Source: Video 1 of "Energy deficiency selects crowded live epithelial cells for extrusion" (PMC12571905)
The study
The authors use cultured MDCKII monolayers (dog kidney epithelium) and mouse lung slices to ask what singles out particular cells in a crowded epithelium for extrusion, in which a cell is squeezed out of the layer apically.

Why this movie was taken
It is an early test of whether cell mass has a part in that choice. Untreated MDCKII cells were grown as small islands on patterned circles (100 µm mesh), leaving cell-free areas for background correction. They were imaged live by quantitative phase imaging (QPI, ×40 objective), which needs no fluorescent label; the phase shift is converted to dry mass. Colour encodes dry mass: blue is low. The caption calls the map parula (yellow high), but the frames supplied run from dark blue through pale tones to orange-red, so the exact colour scale is uncertain. Single panel, apparently a crop of one island. Images every 2 min; no clock or scale bar is visible. Whether the crop includes dividing cells is not stated.

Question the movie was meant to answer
Does a cell's dry mass change, or stay the same, in the period before it extrudes?

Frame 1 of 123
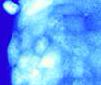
An island of MDCKII kidney epithelium is growing on a patterned adhesive circle. Its cells are held together by E-cadherin junctions coupled to actomyosin and sealed apically by tight junctions. In such epithelia, crowding is relieved by extrusion: the chosen cell and its neighbours contract actomyosin around it and push it out apically while the neighbours close beneath, preserving the barrier. The test here is whether the chosen cell gains or loses dry mass (protein, lipid, nucleic acid) beforehand. Phase delay reports dry mass per area, so a cell that rounds up or narrows appears denser without making anything, and only the sum over its whole footprint gives its mass. Water loss alone would leave that sum unchanged.

At the start the layer is largely continuous up to its free margin, beside a bare background region. Mass per area is uneven: several cells near the margin carry dense, probably taller centres, while those deeper in the island look thinner and flatter. A compact, mass-dense body sits just off the edge, probably a rounded or already shed cell, though mitotic rounding cannot be excluded. One small cell with a dense centre and thin surround lies inside the margin, but nothing yet marks it, or any other, as committed to extrusion.

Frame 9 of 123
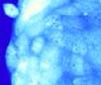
Over about 16 minutes, cells near the margin slide along the free edge and push slightly outward while redistributing their height, but no cell is extruded. The edge cell broadens and bulges into the bare region, and the small cell behind it shifts the same way, so this part of the sheet is probably moving together by crawling and by pressure from behind, with junctions still holding. Cells deeper in the island drift a short way in the opposite direction along the margin, so the sheet is shearing rather than simply expanding.

The tall cells deeper along the margin lose their sharp density peaks while staying bright over a broad area. They are probably flattening, because spreading thins a cell without removing protein or lipid. The small cell's dense body becomes a more even, better-defined oval inside its thin surround, with no clear shrinkage or dimming. That fits early rounding or simple reshaping, and doesn't yet mark it for extrusion.

The body off the edge gradually becomes paler and more angular at a similar footprint. It may be leaking mass as a dying cell would, though tilting or moving out of focus could also explain this; nothing suggests it is dividing.

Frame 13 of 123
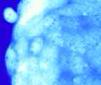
The island is still rearranging without extruding anything. The dense body off the edge pulls in its pointed ends and becomes a smooth oval over about 8 minutes, while sliding along the margin and staying close against it. It does not keep getting paler, so this weakens my earlier suggestion that it was leaking mass. A loosely held cell turning or rounding up under cortical tension explains it better, though its viability is unknown.

The tall marginal cell beside it shifts its densest region toward the free edge, and the margin just below creeps outward. Cytoplasm and organelles are probably moving with a spreading or pushed cell, which needs no new mass. The bulging edge cell becomes slightly narrower and more lens-shaped.

The small cell inside the margin keeps its dense oval and thin surround, with a similar footprint and no sustained change in density. It shows neither clear mass loss nor squeezing by its neighbours.

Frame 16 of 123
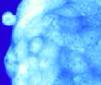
The cell body off the edge is probably still tethered to the island rather than drifting freely. Over about 6 minutes its free side rounds up as it travels further along the margin, while its inner side draws into a blunt shoulder that meets the marginal cell. Cortical tension working against a remaining adhesion would give this shape, though simple overlap with the margin could look the same. Its density changes little, so there is still no sign of it losing mass.

The bulging edge cell widens again and its front becomes more angular, reversing its brief narrowing. It is probably alternating between protrusion and retraction while staying anchored to its neighbours.

The small cell inside the margin holds its place, its dense oval and its thin surround. With no sustained dimming or shrinkage, it gives no sign yet of losing mass or being squeezed out.

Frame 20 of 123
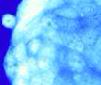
The rounded cell body stays in contact with the island while moving along it, which strengthens the case for a remaining adhesion. Over about 8 minutes it travels a short way toward the bulging edge cell, and its narrow shoulder gives way to a broader, flatter contact with the marginal cell. It is probably rolling or being carried as that contact shifts. Its footprint changes little and its density only flickers, so it shows no sustained mass loss.

The tall marginal cell beside it carries its dense region further down along the free edge, consistent with cytoplasm and organelles moving within it.

Around the small cell inside the margin, the thin border on its margin-facing side sharpens into a curved groove in the last few minutes, while its dense body shifts slightly that way and looks a little more compact. Local thinning where cells meet, or early tension at the junction, could produce this. No ring of closing neighbours is visible, and the slight concentration could be height alone, so extrusion isn't established.

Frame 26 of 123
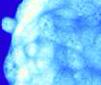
The rounded cell body keeps its hold on the island while its contact broadens. Over about 12 minutes it slides further toward the bulging edge cell, and in the last few minutes it changes from near-round to barrel-shaped, with a wide face against the marginal cell. Renewed adhesion or traction from that moving neighbour could cause this. Its slightly lower density late on fits flattening or a tilt as well as mass loss.

The marginal cell's dense region stretches down the free edge into a longer band, so its contents are probably still redistributing as the cell reshapes or moves.

The small cell inside the margin shifts with its surroundings toward the edge, and its dense oval becomes rounder. The groove beside it fades, returns and softens again, which weakens my earlier suggestion of junctional tension. The thin surround persists without steadily closing in. Rounding alone can raise local density, so neither extrusion nor a change in total mass is established.

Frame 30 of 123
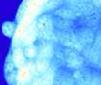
The dense cell behind the bulging edge cell is probably growing taller over a small area. Its peak has been climbing gradually for about half an hour, dipped just before this interval, and now recovers within 2 minutes and edges higher. Contraction or crowding by neighbours could pile its contents up this way, but without a clear outline, a real mass gain can't be separated from local thickening.

The small cell inside the margin keeps moving with the tissue around it. Midway, a thin spot opens briefly beside its dense body and then fades. The body ends up off-centre, with the groove again clear on its margin-facing side. Its contents are probably shifting within the cell, since no neighbours close in and no sustained mass loss is evident.

The tethered body slides further along the margin and its free side rounds again, so the barrel shape was temporary. This fits cortical tension acting against a persistent adhesion. The adjoining marginal cell's dense band also spreads further the same way, consistent with the two moving together.

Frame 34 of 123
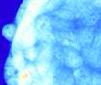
The marginal cells are sliding together along the free edge, while cells deeper in the island drift slightly the opposite way. Over about 8 minutes the tethered body, the small cell, its edge-side neighbour and the dense cell behind the bulge all shift a similar short way along the margin. Crawling or pushing transmitted through intact junctions probably drives this, and the opposing drift means the sheet is shearing or swirling, as confined epithelia can, rather than moving as one block.

The tall marginal cell's dense region broadens inward and advances toward the small cell, so the gap between them narrows. The small cell's dense body becomes more upright and its groove softens. The advancing neighbour may be pressing or overlapping it, but no closing ring is visible, and the blurred outline prevents a judgement on total mass.

The tethered body tapers toward its leading contact while keeping a similar density, as expected if adhesion pulls on a tense cortex. The dense cell's peak keeps rising slowly, probably from local thickening.

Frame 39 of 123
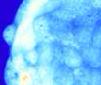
The small cell inside the margin is probably relaxing or lengthening rather than rounding up for extrusion. Over about 10 minutes it keeps travelling with its neighbours, but its density peak softens slightly and its dense body stretches into a slanted oval. The thin zone on its margin-facing side reopens late. Flattening would spread the same protein and lipid this way, and the thin surround argues against neighbours closing in.

The tethered body continues along the margin and settles into a low dome, its taper giving way to a broad base against the marginal cell, as expected if adhesion spreads against cortical tension. It pales modestly while its exposed footprint also shrinks a little, so simple flattening in view isn't enough: part of it may be hidden under or over its neighbour, or it may be losing some mass.

The marginal cell's dense region creeps onward, and its border with the paler cell on its inner side sharpens into an arc, probably a steeper height step at their contact. The dense cell behind the bulge keeps its high peak and gains slightly. Deeper in the island, a rounded cell stands out more clearly as its centre thickens.

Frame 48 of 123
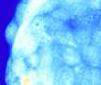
The tethered body is being drawn against the island and is probably strengthening its attachment. Over about 18 minutes its free side retreats toward the margin, its dome gets shallower, and thin skirts run from both ends along the edge. The upper skirt meets a thin flap that has spread outward from the margin above. It keeps paling with no gain in exposed footprint, so overlap with the island or some mass loss is likelier than flattening in plain view.

The marginal cell narrows at its upper neck as its dense region continues down the margin, while the paler cell inside it shifts edgeward and their sharp arc softens. This fits neighbours sliding into the space its bulk is leaving.

The small cell's dense body narrows while its margin-facing thin zone widens, but its density hardly changes, so reshaping explains this better than mass loss; the blurred outline still prevents a sum. No neighbours close in. The dense cell behind the bulge holds its peak, spreading a little wider midway, as the marginal stream carries it onward.

Deeper inside, a rounded cell keeps thickening at its centre, probably as cells around it move together. Nearby, one already thin area becomes thinner and better defined, probably local stretching rather than a hole, since it stays denser than bare background.

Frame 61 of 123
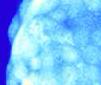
The tethered body is spreading thin against the island, probably as adhesion overcomes the cortical tension that kept it domed. Over about 26 minutes it pales and stretches into a shallow lens along the marginal cell, and by the end its free side has drawn further in and it lies slightly back along the margin. Flattening, overlap or mass loss could each contribute. It now looks much like a thin protrusion, so my assumption that it is a separate cell is less secure.

The marginal cell's bulk keeps advancing, while the paler cell behind it thickens locally, perhaps filling the space left. The dense cell behind the bulge is carried along with this stream and passes partly out of the field, so its later height can't be judged.

The small cell's dense body becomes more compact and rounded by the end at much the same density, which favours reversible shape changes. The surrounding thin zones persist without a closing ring, so early extrusion remains only possible.

Deeper in the island, the rounded cell goes on thickening at its centre, relative to the field around it too. Crowding as neighbours converge could heap it up, though growth can't be separated from height without its outline. The thin area beside it partly recovers density, consistent with temporary stretching.

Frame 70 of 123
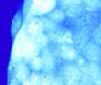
A cell at the upper margin rounds up in two steps. Beside its narrow dense streak, a rounded shoulder with a curved inner border appears within about 2 minutes at the start, softens, and broadens slowly; then within about 4 minutes the whole becomes a bright dome with a sharp inner border, and it holds this shape at the end. Rising cortical tension is the likely cause, since so fast a change is better explained by piling up height than by synthesis. It could be entering mitosis, starting to extrude, or being squeezed by neighbours. No chromosomes or closing ring are visible, and the crop cuts the cell off, so its mass can't be summed. The small cell beneath it becomes a more compact oval, possibly pressed by it.

The tethered body keeps withdrawing along and against the margin, its free side flattening while thin skirts still link it to the island. Its core density holds, so narrowing, not further thinning, dominates now.

The small cell followed earlier stays a rounded body whose density only flickers, with no sustained mass loss or inward closure. The dense cell behind the bulge has now slid out of the field. The rounded cell deeper in the island keeps its thickened centre.

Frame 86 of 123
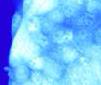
The edge cell below the advancing marginal cell puts out a small, thin protrusion into the bare region. A slight swelling of the margin becomes a distinct bud within about 6 minutes, then slowly lengthens into a knob on a narrow neck by the end. Blebs in other cells usually retract within a minute or two, so this slower growth suggests a membrane extension or a fragment starting to detach; attached debris is possible. It carries very little mass.

The marginal cell's bulk keeps moving toward the small cell, closing the gap between them. The small cell's dense body rounds up, then becomes a slanted oval at the end, staying bright, so it is probably being deformed by its neighbour. There is no closing ring or sustained dimming.

The upper dome stays rounded for this half hour without visibly dividing or leaving, and its inner border finally softens. This fits slow relaxation, but mitosis can't be ruled out because the cell is cropped.

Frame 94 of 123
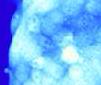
A cell in the island's interior abruptly reshapes and becomes denser, making it the strongest extrusion candidate so far, rather than the small marginal cell I had been following. It is the rounded cell whose centre had thickened gradually over the first two hours or so. For about 8 minutes it broadens slightly and pales, but the field around it dims by a similar proportion, so this shows no loss of its own. Then, within 2 minutes, it becomes a sharply bordered, uneven oval, densest first at one end. Over the next 6 minutes it becomes a compact body and very dense throughout, with only a modest change in outline. Synthesis can't add that much so quickly, so its contents are probably piling up: actomyosin contraction and drawing-in of its thinner edges would both do this. Water loss could accompany it, but only a smaller footprint would make that visible here. Mitotic rounding remains possible, though it is usually slower; no chromosomes, closing ring or completed exit is visible.

The neighbour on its margin-facing side thins over the same period, probably stretched as the cell contracts. Just beyond its lower end, a second, smaller dense mound appears shortly before the abrupt change and persists, perhaps local crowding. The upper dome and the small cell beneath it lose density, consistent with relaxation.

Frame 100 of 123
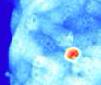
The interior cell is very probably being extruded. Its dense body tightens for about 2 minutes more, then loosens, becoming triangular and by about 8 minutes a slanted, slightly paler pear. Within the next 2 minutes it snaps into a small, sharply bordered sphere with by far the highest mass per area in the field. Mitotic rounding usually takes longer, so a sudden actomyosin contraction or release from neighbours fits better, probably lifting the cell apically. My earlier note read its compaction as a steady build-up, but that partly reversed before the real collapse.

The thin neighbour on its margin-facing side sends a pointed tip toward the sphere, and tissue of ordinary density occupies the rest of its former footprint, suggesting neighbours are closing in without an obvious gap; closure beneath it can't be seen. By the end the sphere becomes a lobed oval, perhaps blebbing or tilting.

Its density jump mainly reflects piled-up height in a smaller outline. The loosening beforehand spread the body wider as it paled, so it needs no mass loss.

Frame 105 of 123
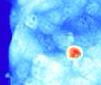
The extruding cell settles into a stable, rounded body on or above the layer, as expected once its neighbours' grip gives way to its own cortical tension. Its lobed oval smooths out within about 4 minutes, the short tail on its underside shrinks away, and the cell then stays round while drifting slightly deeper into the island. Its footprint widens a little and its dense core broadens without paling, so it shows no obvious mass loss after the collapse. Slight swelling, turning or a rise out of focus could each explain the widening. With no furrow or paired daughters, division looks less likely, though 10 minutes is too short to exclude it.

The neighbours appear to fill in around it: the thin groove and spot below gain density, while the thin cell's pointed tip becomes fainter where it meets the sphere. No gap opens, fitting a maintained barrier, but basal closure stays hidden. The granular neighbour on the cell's upper side, which touched it before the collapse, narrows to a small mound without losing peak density, probably because the two have pulled apart.

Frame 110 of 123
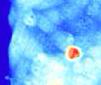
The extruded cell keeps its rounded form without spreading back into the layer, as expected of a cell now held mainly by its own cortical tension. Over about 10 minutes it stays almost in place with a similar footprint, becoming only slightly blunter-sided while its densest part sits toward the island's interior. Turning or organelle movement could cause that. It shows no furrow or paired daughters, which further favours extrusion over division, and no sustained paling, so large mass loss after the collapse is unlikely. This says little about its mass beforehand.

The thin neighbour's pointed tip clearly meets the cell again; it may be in contact or may pass beneath. The small mound on the cell's upper side also persists, with a sharp arc against the thin area beyond. No gap opens around the cell, and the layer on its lower side, away from the upper margin, grows steadily denser, so crowding or thickening continues there.

At the free edge, the small bud flattens but remains tethered by its thin neck. Further up, the thin lens left by the once-tethered body moves along the margin and bulges slightly outward, its border with the island now blurred, probably as it spreads and protrudes.

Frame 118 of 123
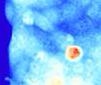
The thin lens at the upper margin, continuous with the once-tethered body, is spreading outward, probably by actin-driven crawling on the adhesive patch. Its slight bulge becomes a broad, rounded lobe over 16 minutes as it also travels further up the margin. A body that had been rounded and loosely held thus behaves like a spreading edge cell, so it was probably alive, unless the marginal cell behind it has taken over that stretch of edge. The margin just below stays nearly fixed, so a notch forms between them, perhaps where a junction or a slower neighbour holds it back.

The extruded cell stays round and almost in place, widening slightly as its densest material narrows to the interior-facing side. Turning, swelling or slight flattening could redistribute the same mass this way; some loss is possible, but its summed mass isn't measured here. Still no furrow or daughters appear about 38 minutes after the collapse, further favouring extrusion.

The thin neighbour partly regains density and its tip blunts, leaving denser tissue between it and the extruded cell. It is probably relaxing while other cells fill that contact, so the link seen at frame 110 was not lasting. No gap opens, though basal closure remains hidden.

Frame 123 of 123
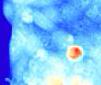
The extruded cell stays rounded on or above the layer to the end, about 48 minutes after its collapse, without respreading or dividing, so extrusion remains the best reading. Over these last 10 minutes its outline barely changes, while its densest material settles into one compact spot on the interior-facing side. This could be a condensed nucleus or simply a turn of the cell; it shows no net paling.

The thin neighbour narrows as denser tissue beside the small mound expands into its footprint, probably neighbours redistributing into space around the extrusion site. No gap appears, though basal closure is still hidden. At the upper margin, the lobe formed from the once-tethered body keeps creeping outward over its fixed notch.

For the question asked, the images rule out neither constant mass nor modest loss. The extruding cell's slight paling before it contracted was shared by the field around it, so nothing in its own signal points to a loss; only its mass summed over its whole footprint, followed through that period, could decide.

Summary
MDCKII cells hold together through E-cadherin junctions and actomyosin, so pushing and crawling by one cell deforms its neighbours. In epithelia generally, extrusion uses this contractile system to squeeze a cell out apically while neighbours close beneath it.

For about the first 3 hours (0–178 min), the island rearranged. During roughly the first two hours marginal cells slid along the free edge while deeper cells drifted the opposite way, and several cells changed thickness. A rounded body at the edge kept contact, paled and flattened into a thin lens that later moved back up the margin and spread outward as a lobe. A cell at the upper margin rounded in two steps (about 122 and 136 min) and later relaxed.

The cell that extruded lay in the interior. Its centre thickened gradually from about 35 to 130–150 min. At about 180 min it abruptly became sharply bordered and dense, peaking at about 188 min; it partly loosened, then collapsed by 196 min into a small, very dense sphere. It stayed rounded to the end (244 min), neither respreading nor visibly dividing, while denser tissue partly filled the area beside it and no gap opened. Extrusion is the best reading, though apical exit and basal closure cannot be seen from above.

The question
The movie answers this only partly. The extruding cell showed no obvious drop in dry mass beforehand, which is compatible with constant mass, but a modest change cannot be excluded. It paled slightly over about 152–178 min (frames 77–90), but the field around it dimmed by a similar proportion, so there was no loss specific to this cell. Its earlier thickening could be crowding or growth. Its sharp density rise through frames 91–99 came too fast for synthesis, so it reflects concentration or piled-up height, with or without water loss. The colours are an uncalibrated scale and the cell has no clear outline before frame 91, so its total cannot be read from them. Frames 99–123 show a persistent dense body but say little about its mass before extrusion. A decision needs mass summed over the cell's outline from well before frame 77, in many cells with non-extruding controls.

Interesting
1. The extruding cell densified, partly loosened, then collapsed (frames 91–99). An early reversible contraction or a brief water loss could precede commitment. The study's phase movie of MDCKII cells also shows two steps: junctions around a cell suddenly brighten, partly fade, and the cell collapses later (about 38 min by that movie's clock, against 16 min here). I am fairly sure of the sequence, but not of the cause or that the steps correspond. Imaging cell volume, myosin and dry mass together, with and without myosin or ion-channel inhibitors, would separate these.

2. A thin neighbour kept or renewed a pointed contact with the extruding cell (frames 99–110), then narrowed as denser tissue took over part of its footprint. It could be a stretched junction or a protrusion closing beneath. Confidence is moderate for the contact and low for its role. Confocal side views of labelled E-cadherin and actin in mosaic islands would test it.

3. Thickening or rounding alone did not predict extrusion: the upper dome (frames 70–94) relaxed, whereas the interior cell, less dense than several marginal cells, extruded. A free edge may relieve crowding, and the opposing flows may have crowded the interior. Confidence is low with so few cells. Comparing extrusion rates after rounding at the edge and centre, in open and confined islands, would test this.

